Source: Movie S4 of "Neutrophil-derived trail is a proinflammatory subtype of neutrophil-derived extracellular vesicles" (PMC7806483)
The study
The authors compare two kinds of vesicles released by human neutrophils: trails, left by neutrophils migrating on a fibronectin-coated surface, and microvesicles, collected from neutrophils on an uncoated surface. They test how each is made, what it contains and how it affects bacteria, monocytes, macrophages and mice with inflammation.

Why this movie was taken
It examines whether macrophages interact directly with the microvesicles; a companion movie does the same with trails. THP-1 cells (a human monocytic line) were turned into unpolarised (M0) macrophages with PMA for 48 h, then placed in a chamber with isolated microvesicles. Green is the dye carried by the microvesicles (calcein-AM in the movie legend, Cell Tracker Green in the methods and figure legend); no stain is described for the THP-1 cells, which are seen in the grey transmitted-light image. Single panel, live imaging at 37 °C. The printed clock runs from 0:00:00 to 1:00:00, read as 1 h. Scale bar 10 µm.

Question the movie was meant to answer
How, if at all, do the macrophages and the green microvesicles interact over the hour, and what happens to the green signal?

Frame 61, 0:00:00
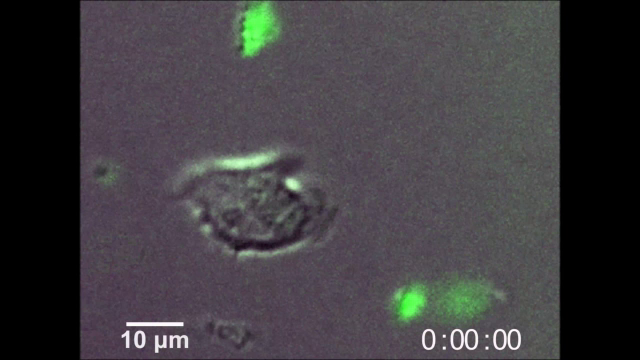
The system is a macrophage faced with neutrophil debris of the kind it would clear at an inflamed site. PMA drives THP-1 monocytes to stop dividing, adhere and become phagocytic. Such cells normally probe their surroundings with actin-driven ruffles and lamellipodia, bind particles through surface receptors (for vesicles, often those recognising exposed phosphatidylserine or opsonins), then engulf them and deliver them to acidifying, degradative phagosomes. The microvesicles carry an esterase-activated dye trapped in their lumen, so the signal marks vesicle content. If it moves into the macrophage, that would suggest uptake; if it fades, leakage, digestion or bleaching could each be responsible.

At the start, the macrophage and the labelled material are still separate. The macrophage, roughly 28 µm long, is attached and elongated, with granular cytoplasm and a broad, refractile margin along one flank that is probably a raised ruffle or lamella. Its interior shows no clear dye; the bright spot near its edge is probably refractile too, since its tint follows its transmitted-light brightness. The strongly labelled bodies lie about 15 µm or more from its edge. At about 5–10 µm they are far larger than single microvesicles, usually under 1 µm, so they are probably aggregates, although labelled neutrophil fragments are possible. The more diffuse one may be out of focus.

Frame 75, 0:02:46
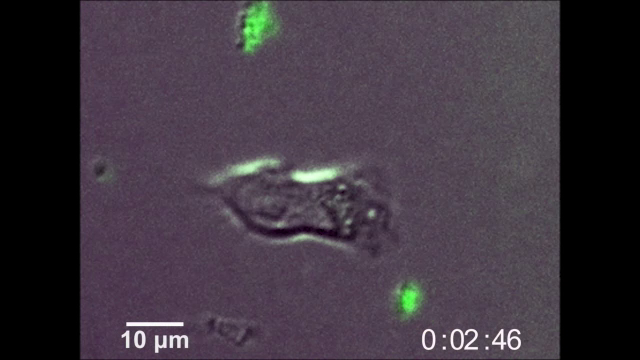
The macrophage has polarised and begun crawling toward the nearest labelled aggregate, without yet touching it. A small ruffle first forms on its lower flank and is withdrawn by about 1:23, while a ruffled lamella takes over at the end facing the aggregate, as if competing protrusions had resolved into one front. Actin polymerisation probably drives that front, which advances about 10 µm. The knobbly rear margin then smooths and pulls forward, consistent with adhesion release and actomyosin contraction, and granular cytoplasm fills the new front. The bright spot lengthens along the growing edge, favouring refractile membrane over a captured vesicle.

The cell may be following a cue from the aggregate, but one short path cannot exclude random migration. The aggregate itself stays put, several micrometres ahead, so it is probably attached. The diffuse body beside it is gone by 0:23, and another appears only briefly, so these were probably drifting in the medium. The macrophage still shows no clear internal dye.

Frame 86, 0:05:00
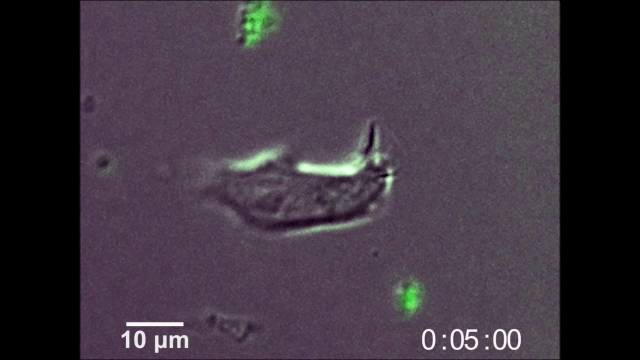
The macrophage stops advancing and re-aims its front, turning away from the nearest aggregate. The ruffled lamella facing the aggregate is pulled back or smoothed into a rounded margin by about 3:33. From 4:00 protrusion shifts to the opposite corner of the same end, where a fold rises, curls back over the front by 4:33, and by 5:00 stands as a narrow projection about 7 µm long. Actin assembly has probably moved to this corner while the older lamella, lacking firm adhesion, was retracted. The projection could be a spike or a ruffle seen edge-on.

The gap to the aggregate has roughly doubled to about 12 µm, which weakens the earlier suggestion of guidance by a cue from it; undirected probing now fits better. The bright flank bends upward with the rising fold, further evidence that it is refractile membrane. Both labelled aggregates remain untouched, yet each has already lost about half of its signal since 0:00. Losing dye equally without contact points to bleaching, perhaps with leakage, and not to anything the macrophage does. The cell shows no clear internal dye, so there is no sign of uptake yet.

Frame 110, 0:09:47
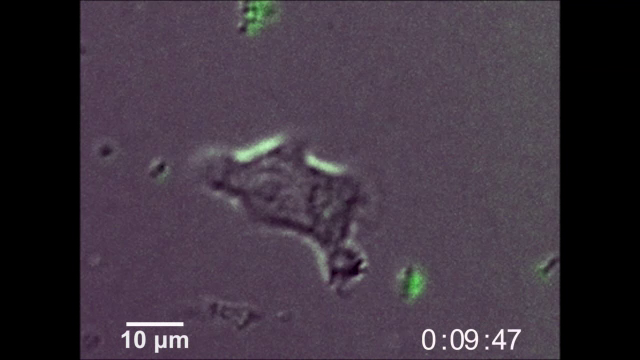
The macrophage turns back toward the nearest aggregate and concentrates its protrusive activity into a single arm. The narrow projection folds over the front as a curved sheet at 5:47, so it was a ruffle rather than a spike, and it is soon lost. By 7:23 a thin, broad lamella spreads from the flank and corner facing the aggregate. By 8:10 its edge is ruffling, and it then narrows into an arm roughly 9 µm long with a dark, folded tip. New actin assembly there, with retraction of the opposite corner, would explain the turn; the bright strip shortens along that corner, as refractile membrane would.

The tip is now about 5 µm from the aggregate, but there is no contact. This return makes guidance by a cue plausible again, so my preference for undirected probing was premature, though one turn cannot settle it. Clusters drifting past, one close to the front at 5:47, are not retained, and no clear dye appears inside the cell.

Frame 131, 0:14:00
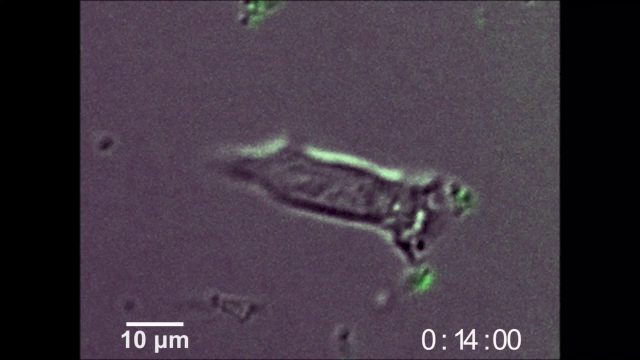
The macrophage abandons its single arm, rebuilds a broad ruffling front and brings that front up to labelled material. The arm is drawn back by 10:23, and by 11:10 the front carries parallel folds. At 12:00 rounded, refractile bodies lie just behind the folds. These could be macropinosomes formed as ruffles closed over medium, although their formation is not resolved; they show no distinct dye, so they are not evidence of vesicle uptake. The body then stretches to about 40 µm as the front gains ground faster than the tapering rear follows.

By 14:00 one corner has narrowed into a point that reaches, or nearly reaches, the original aggregate. The aggregate tilts and shifts by about 1.5 µm after 12:00, having held its place until then, so it may already be nudged. At the opposite corner lies another labelled cluster, several micrometres away at 13:10. It probably drifted in, since it moved much more than the cell edge did. The front curves inward between the two, as if each corner were probing or adhering. No engulfment is visible. The original aggregate now carries only about a quarter of its starting signal, so most of its fading came before any uptake and cannot be digestion.

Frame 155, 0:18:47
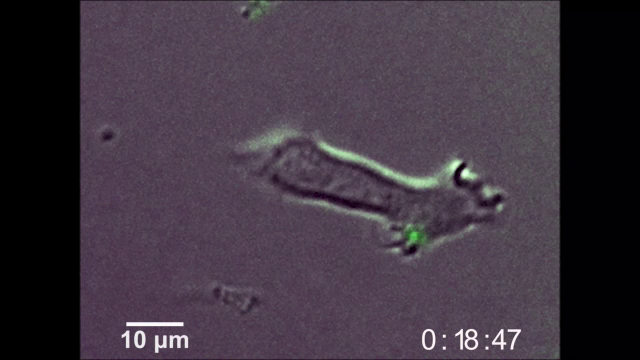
The macrophage has now caught the original aggregate and is hauling it in, which confirms the contact suspected at 14:00. Its front first spreads into a thin fan that meets the aggregate by about 16:24. As that corner withdraws, the aggregate moves with it, about 4 µm by 17:11 and roughly 7 µm in all relative to fixed debris. Material that had hardly moved for 16 minutes travels only once touched, so the cell is probably pulling it through receptors coupled to retracting actin and myosin. Phosphatidylserine and its receptor MerTK are candidates: in human monocyte-derived macrophages, masking the one or inhibiting the other reduced uptake of neutrophil microvesicles [PMC5925578].

By 18:47 the dye lies within the cell outline, compact and bright, flanked by short finger-like projections. This fits early phagocytosis, but a closed cup is not resolved, and the aggregate could still sit on the surface. Its total signal is nearly the same as at 14:00, so capture itself causes no sudden dye loss.

The second cluster is not engulfed: it overlaps the front at 14:47, lies against the flank farther back at 15:12 and is clear of the cell by 15:34. Meanwhile new ruffles rise at the far end of the front, so capture has not stopped protrusion.

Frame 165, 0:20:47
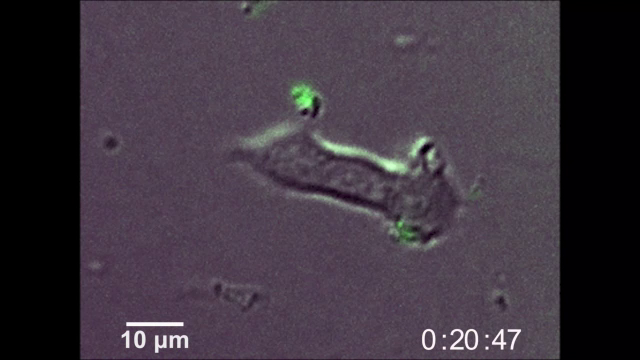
The macrophage now works on the captured material while pulling in the far end of its front. The compact dye becomes grainy by 19:11, and by 19:47 one bright punctum stands apart from a dimmer cluster. The finger-like projections are gone by then, and a thin lamella spreads beside the dye. Actin-driven membrane is probably loosening the aggregate and perhaps enclosing pieces separately, although an aggregate tilting on the surface would look similar. By 20:47 the dye is patchy but still local, next to a ruffling edge, so internalisation remains unproven. It is dimmer only in this last image, after holding nearly steady since capture. So abrupt a drop suits a focus change or tilt better than digestion.

The opposite corner narrows to a point, then retracts after 20:11, leaving a rounded, ruffling front and a cell about 6 µm shorter. A large new aggregate appears by 20:24 and has moved nearly 20 µm along the flank by the next image, about half a minute later, so it is drifting. It ends close to the rear shoulder, without evident capture.

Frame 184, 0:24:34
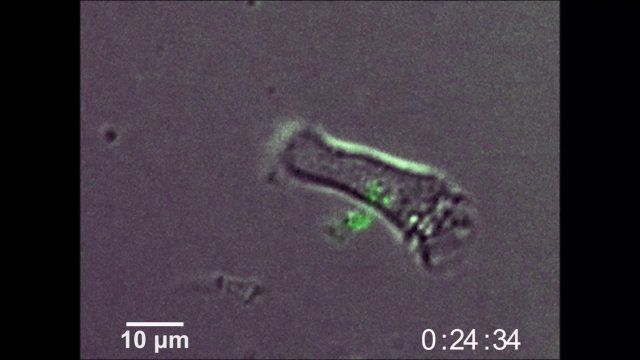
The macrophage now appears to have internalised the captured material and to be carrying it rearward. The dye stays near the front corner until about 23:24, as a punctum beside a dimmer cluster. It then moves inward, about 3 µm by the next image near 23:37 and about 2 µm more by 24:34, to lie among granular cytoplasm as several small puncta. Movement against the cell's advance fits phagosomes carried toward the cell centre, probably by dynein on microtubules. Rearward flow of surface-bound pieces is still possible. The dye remains punctate, with no sign of release into the cytosol.

Ruffling at the opposite corner is followed by a round, dye-free refractile vacuole of about 2 µm at 22:01, probably a macropinosome. It is no longer distinct by 24:01, when that corner has flattened and protrusion has shifted to the dye's former corner, now crowded with refractile bodies and a new lamella. The tapered rear retracts about 5 µm.

The aggregate at the rear shoulder drifts away, confirming no capture. Another passes the front and reaches the concave flank by 24:34, where contact is possible.

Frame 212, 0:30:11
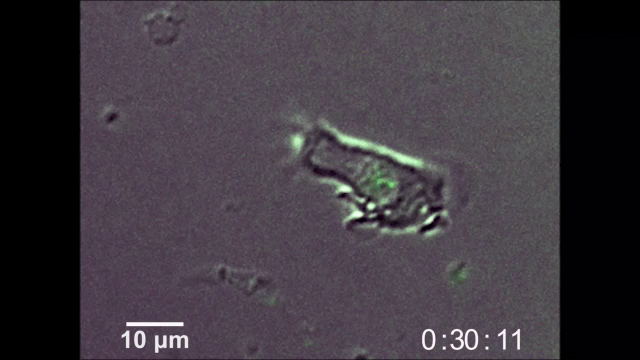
The macrophage keeps its captured material while reorganising its front around it. The dye stays within about 2 µm of its place on the substrate as the rear advances about 2 µm and the front rounds up, shortening the cell by roughly 5 µm. The puncta therefore end up near the middle of the cell. Staying there through such remodelling strengthens the case for internal phagosomes, though a surface position is not formally excluded. By 28:25 the dye covers a slightly wider, finer-grained patch, suggesting that phagosomes have separated or fragmented. It remains punctate, without clear filling of the cytosol, and its total signal fluctuates without a sustained fall, so there is no sign of rapid digestion.

Protrusion shifts from the end of the cell to the concave flank, where ruffles and small refractile bodies gather from 28:25; some may be macropinosomes, but they carry no distinct dye. The aggregate beside that flank has left by 25:34, so any contact was not a capture, and others drift past untouched. Retention so far follows sustained engagement by the front, not mere proximity.

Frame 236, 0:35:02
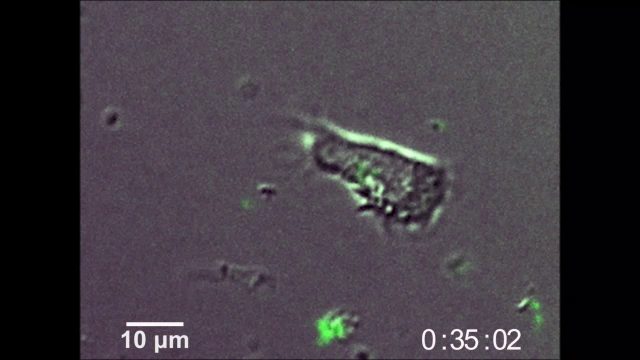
The macrophage has paused its advance and now holds the captured material beside what is probably its nucleus. From about 31:01 the dye puncta creep rearward against a smooth round body that becomes visible, about 2 µm by 32:38 and roughly 3 µm by 35:02. This supports internal phagosomes gathered near the nucleus, where late endosomes and lysosomes commonly cluster, although fusion with lysosomes is not shown.

A ruffle on the concave flank folds into a loop by 31:01 and collapses. Bright, dye-free bodies of 1–2 µm gather there by 33:25, consistent with macropinosomes; by 35:02 they are less distinct and adjoin the dye, but mixing is not resolved. Protrusions at the front are short-lived and end in a rounded margin.

The captured dye loses about a quarter of its signal in this interval. A cluster still outside the cell also dims, while a newly arrived aggregate is bright, so bleaching, leakage or focus could explain fading without digestion. Faint dye at the front corner at 34:12 is not retained.

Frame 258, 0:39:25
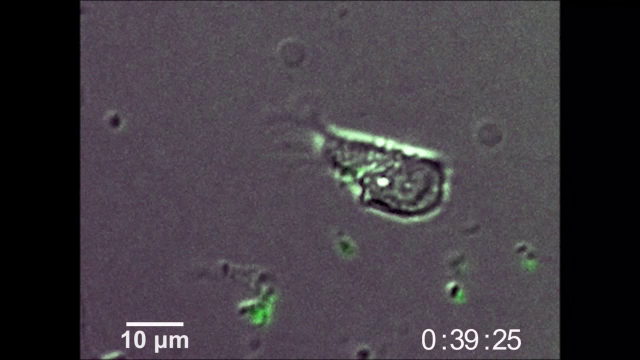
The macrophage quietens its front, becoming rounder and more compact while keeping the captured material. Ruffles on the concave flank persist until about 36:25, then diminish, and by 39:25 the leading end has a smooth, curved margin. The rear draws forward about 2 µm with little front advance, consistent with reduced actin protrusion and continued actomyosin contraction. A round contour with a small central spot now stands out at the front end, probably the nucleus and a nucleolus.

The dye remains on the rearward side of this contour, changing from a patch into fainter puncta and short strands, some nearer the flank. Phagosomes may be separating or moving individually, with no clear cytosolic filling. Beside them, refractile material settles into a compact body of about 2 µm after 38:02, perhaps a vacuole; its brightness prevents judging whether it contains dye.

The captured dye falls by about 40%. An aggregate that arrived bright and caught on debris outside the cell falls by about a third and loosens. Dimming after late arrival favours bleaching under the imaging light, and the similar loss means fading still does not show digestion. Another cluster drifts in and by 38:48 comes to rest roughly 3–4 µm from the macrophage without provoking a protrusion.

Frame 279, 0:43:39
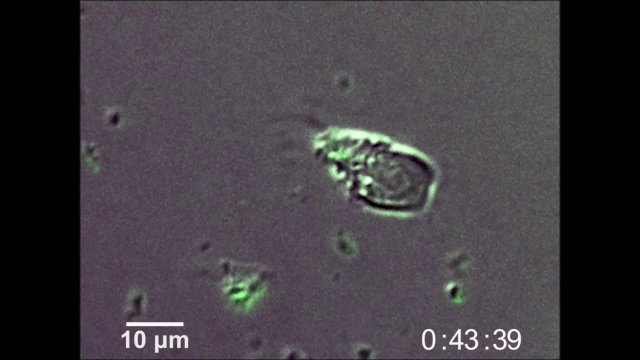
The macrophage is now drawing in its former front and shifting its contents toward its rear, so its polarity may be weakening or reversing. The rear tip stays in place beside fine trailing strands, probably retraction fibres, while the front withdraws about 2–3 µm. That front first becomes angular and slightly indented around 40:49–42:49, then smooths. Actomyosin contraction against a still-attached rear would explain this better than crawling.

The probable nucleus moves rearward with the front, and granular cytoplasm fills the narrow rear. The dye moves with it, about 5 µm toward the rear corner, as fine puncta and patches whose total signal does not fall further. Moving with the cytoplasm favours internal phagosomes, though refractile granules blur the dye's limits and digestion remains unproven. The bright vacuole persists until 42:49, then becomes smaller and less distinct.

Outside, a drifting cluster touches a settled aggregate at 41:39 and leaves by 42:49, while the debris-bound aggregate spreads without the macrophage. Loosening therefore does not require phagocytosis.

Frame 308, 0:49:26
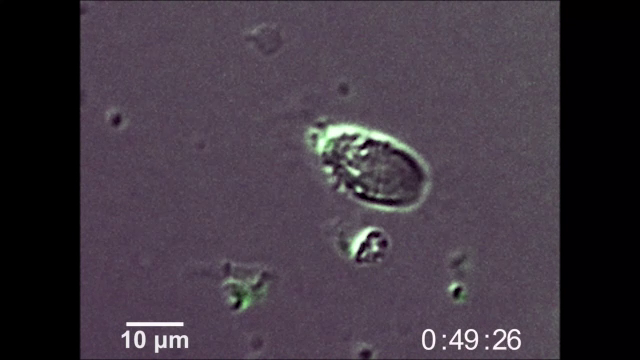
The macrophage stays compact and nearly stops migrating while its contents continue to settle toward the old rear. Its angular front rounds off and withdraws about 1 µm, and a small knob-like protrusion, roughly 1–2 µm, builds at the rear tip from about 46:26 as the trailing fibres fade. Weak protrusion at the former rear fits faltering polarity, but it is too small to show reversal.

The dye shifts another 2–3 µm toward that tip by 48:26, shrinking to a dim patch beside the refractile edge. Phagosomes may be moving with granular cytoplasm, although at the margin a surface position is harder to exclude. Labelled clusters outside also dim, the debris-bound aggregate losing about half over the same minutes, so digestion remains unproven. Bright vacuoles, conspicuous from 45:39, shrink by 49:26; they show no distinct dye and may be emptying, fusing or leaving focus.

A granular, weakly labelled body of about 6 µm, possibly a cell fragment, drifts in by 48:49. It moves about 5 µm more by 49:26, to lie beside an aggregate roughly 3 µm from the macrophage, which sends out no protrusion toward it.

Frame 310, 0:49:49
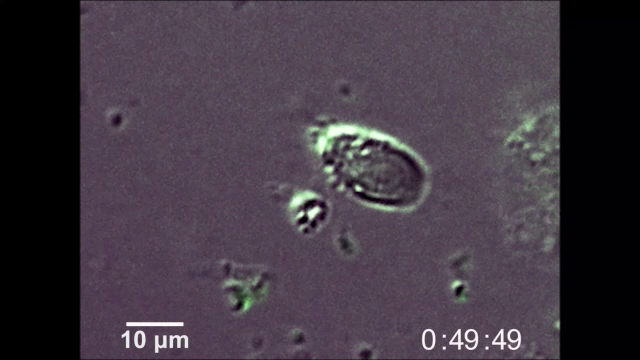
The macrophage holds its compact shape and barely changes between these two images. The dim dye patch stays at its rear corner, so the captured material shows no further transport on this timescale.

What moves is its surroundings. By 49:49 the granular body lies about 12 µm from its former place, with its internal granules rearranged as if it had rolled. It now sits roughly 2–3 µm from the macrophage's granular flank. The field at 49:39 only repeats the earlier image, so the move took anything up to about half a minute, at 0.4 µm per second or more. That is several times faster than this macrophage crawled at its most active, about 10 µm in nearly three minutes, so flow probably carried the body. The aggregate it had been beside stays behind, consistent with firmer adhesion to the substrate.

A much larger granular mass, over 20 µm across and out of focus, also enters the field in this interval, probably a drifting cell or clump. The macrophage has extended no protrusion toward either body, though the time for a response is short.

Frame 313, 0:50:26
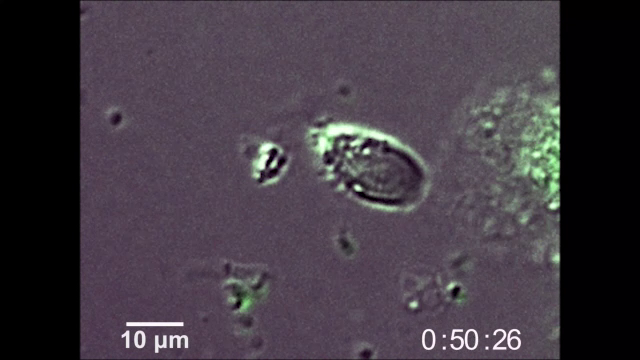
The macrophage keeps its compact shape and its dim, dye-bearing rear corner while unattached material is swept around it. The granular body that lay 2-3 µm from its flank is about 11 µm away by 50:26, beyond the rear tip and reoriented. The macrophage therefore did not capture it, and flow remains the likely driver. The field looks unchanged through 50:13, possibly a held image, so neither the speed of the move nor the macrophage's stillness in those seconds can be judged.

The large mass now reaches within about 6 µm of the macrophage's former front. It spans over 30 µm and carries many bright, labelled granules, which favours a loose clump of microvesicles over a single cell, although labelled cell debris could look similar. A small cluster also arrives beside a settled aggregate. So much new labelled material nearby has not yet drawn out a ruffle or lamella, but the response time is too short to show unresponsiveness.

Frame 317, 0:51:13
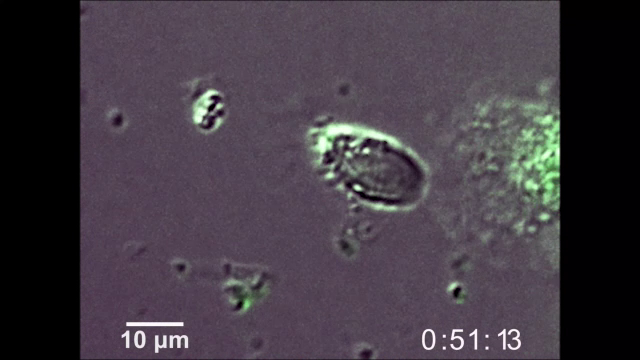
The macrophage stays compact with its dim dye patch still at the rear corner, but loose material has now drifted up against its flank. By 51:03 a granular, weakly labelled cluster, about 5 µm across, lies between that flank and a small particle that was already there, touching or nearly touching the cell. The cluster beside the settled aggregate has gone, and its loss matches this arrival: a move of roughly 15 µm, similar in direction and distance to the granular body's 14 µm shift. Shared flow therefore probably carried both, although a new macrophage protrusion cannot be fully excluded. No cup or ruffle encloses the cluster, so this is possible contact, not capture.

The granular body is now about 15 µm beyond the rear tip. The settled aggregates stay put, and the large clump barely shifts, so it may be partly attached or in slower flow. The field looks unchanged until 50:49 and again after 51:03, possibly from held images, so the timing and the macrophage's response remain uncertain.

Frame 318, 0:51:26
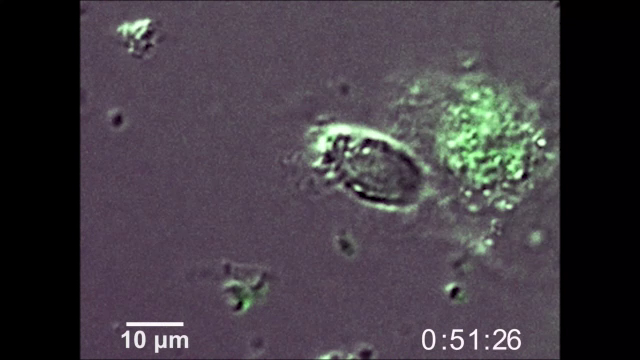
The macrophage stays compact and anchored while flow delivers the large labelled clump to its former front. By 51:26, within about half a minute of the previous distinct image, the clump has moved roughly 12 µm, bringing its dense core within about 2-3 µm of the cell and its loose outer granules over the front margin, where contact is now possible. It was therefore not firmly attached, and my suggestion of partial attachment was wrong. It looks sharper, perhaps because it is settling toward the cell's plane, and its many separate granules still favour a loose aggregate.

The cluster beside the flank was not captured: it is gone, and similar faint material now lies at the rear corner, about 15 µm away along the flow. The granular body also moves on, by about 18 µm, while settled aggregates stay put.

Small labelled flecks blur the macrophage's front edge, but overlying clump material explains them as well as a new ruffle would. The dim rear dye patch is unchanged, so no new uptake is shown.

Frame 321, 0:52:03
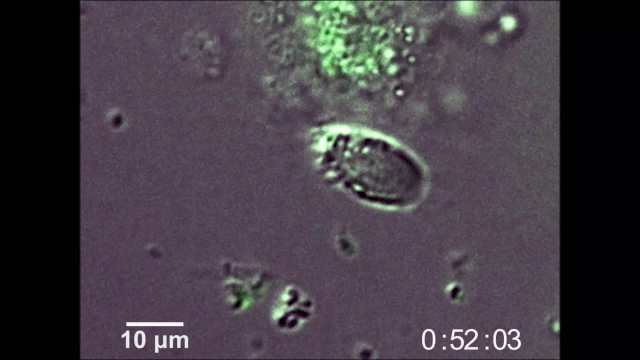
The macrophage lets the large labelled clump pass without retaining any visible part of it, so possible contact at its former front did not lead to capture. By 52:03 the clump has moved roughly 30 µm around the cell, and its dense core now lies about 8 µm beyond the bright flank. The front left behind is a smooth, continuous margin, so the flecks that blurred it belonged to the clump rather than to a new ruffle. The faint material at the rear corner has also gone, while the macrophage and settled aggregates hold their places, consistent with flow outpacing adhesion. Earlier capture involved an active, protruding front; this compact cell may be less able to grip, or the clump may have passed above it.

The dim rear dye patch persists without obvious gain. A granular body about 7 µm across now lies beside a settled aggregate, probably the cluster previously at the field's edge. The field looks unchanged until 51:49, so the cell's response in those seconds cannot be judged.

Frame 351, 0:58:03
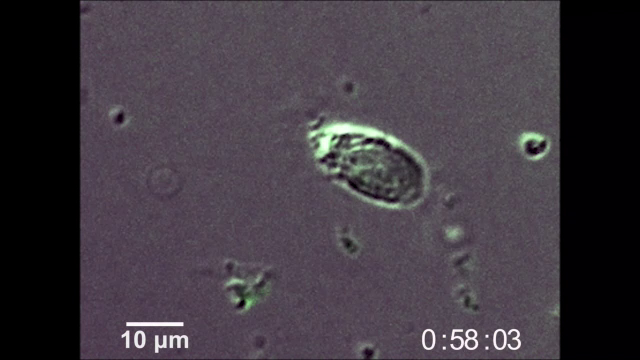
The macrophage has stopped migrating and stays compact, while its interior keeps reorganising and takes on a faint diffuse signal. Its outline moves less than 0.5 µm in six minutes, and the small projection at the rear tip persists without growing into a new front. Most of the bright 1 µm vacuoles are lost by 53:03, probably by shrinking, fusing or leaving focus. Fine strands and granules then become clearer across the probable nuclear region, until by 58:03 its smooth contour is hard to follow. Organelles may be spreading over the nucleus, although a slight focus change could look the same.

The punctate dye at the rear corner is now too dim to separate from the refractile edge. Over the cell body, including the probable nuclear region, weak signal rises from about 53:03, while the medium outside stays flat and transmitted-light brightness changes little. Dye released from phagosomes into the cytosol could do this, but so could rising autofluorescence, uptake of free dye or out-of-focus light.

The large clump is gone by 53:03, and the granular body drifts past the settled aggregate and leaves by 55:03. Small clusters come within a few micrometres of the bright flank at 56:03 and the rear tip at 57:03, yet neither is retained. With no active front, the macrophage makes no visible new capture.

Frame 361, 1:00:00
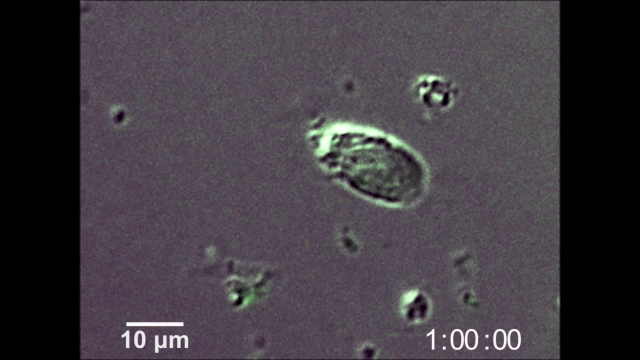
The macrophage ends the hour compact, non-migrating and making no visible new captures. Its outline and small rear projection hold over these two minutes, while internal strands and granules shift only slightly. Dim signal at the rear corner still merges with the refractile edge, so the final state of the punctate dye cannot be read. The faint diffuse signal over the cell body persists and edges upward, with the medium outside flat; released dye and autofluorescence remain equally possible.

Loose material keeps passing. A small particle near the rear tip at 59:03 is gone by 59:40, and by 1:00:00 a granular cluster has travelled about 20 µm between two successive images to within roughly 7 µm of the bright flank. A rounder body below moves in a similar direction, which fits flow. The macrophage extends no protrusion, though the time is short.

Over the hour, one aggregate was actively pulled in and probably internalised, its dye becoming punctate and moving rearward. About three-quarters of its signal was lost before contact, and the fading after capture was no faster than that of labelled material outside. Bleaching therefore accounts for the dimming at least as well as digestion, trafficking is the better-supported process, and one cell cannot show how common this is.

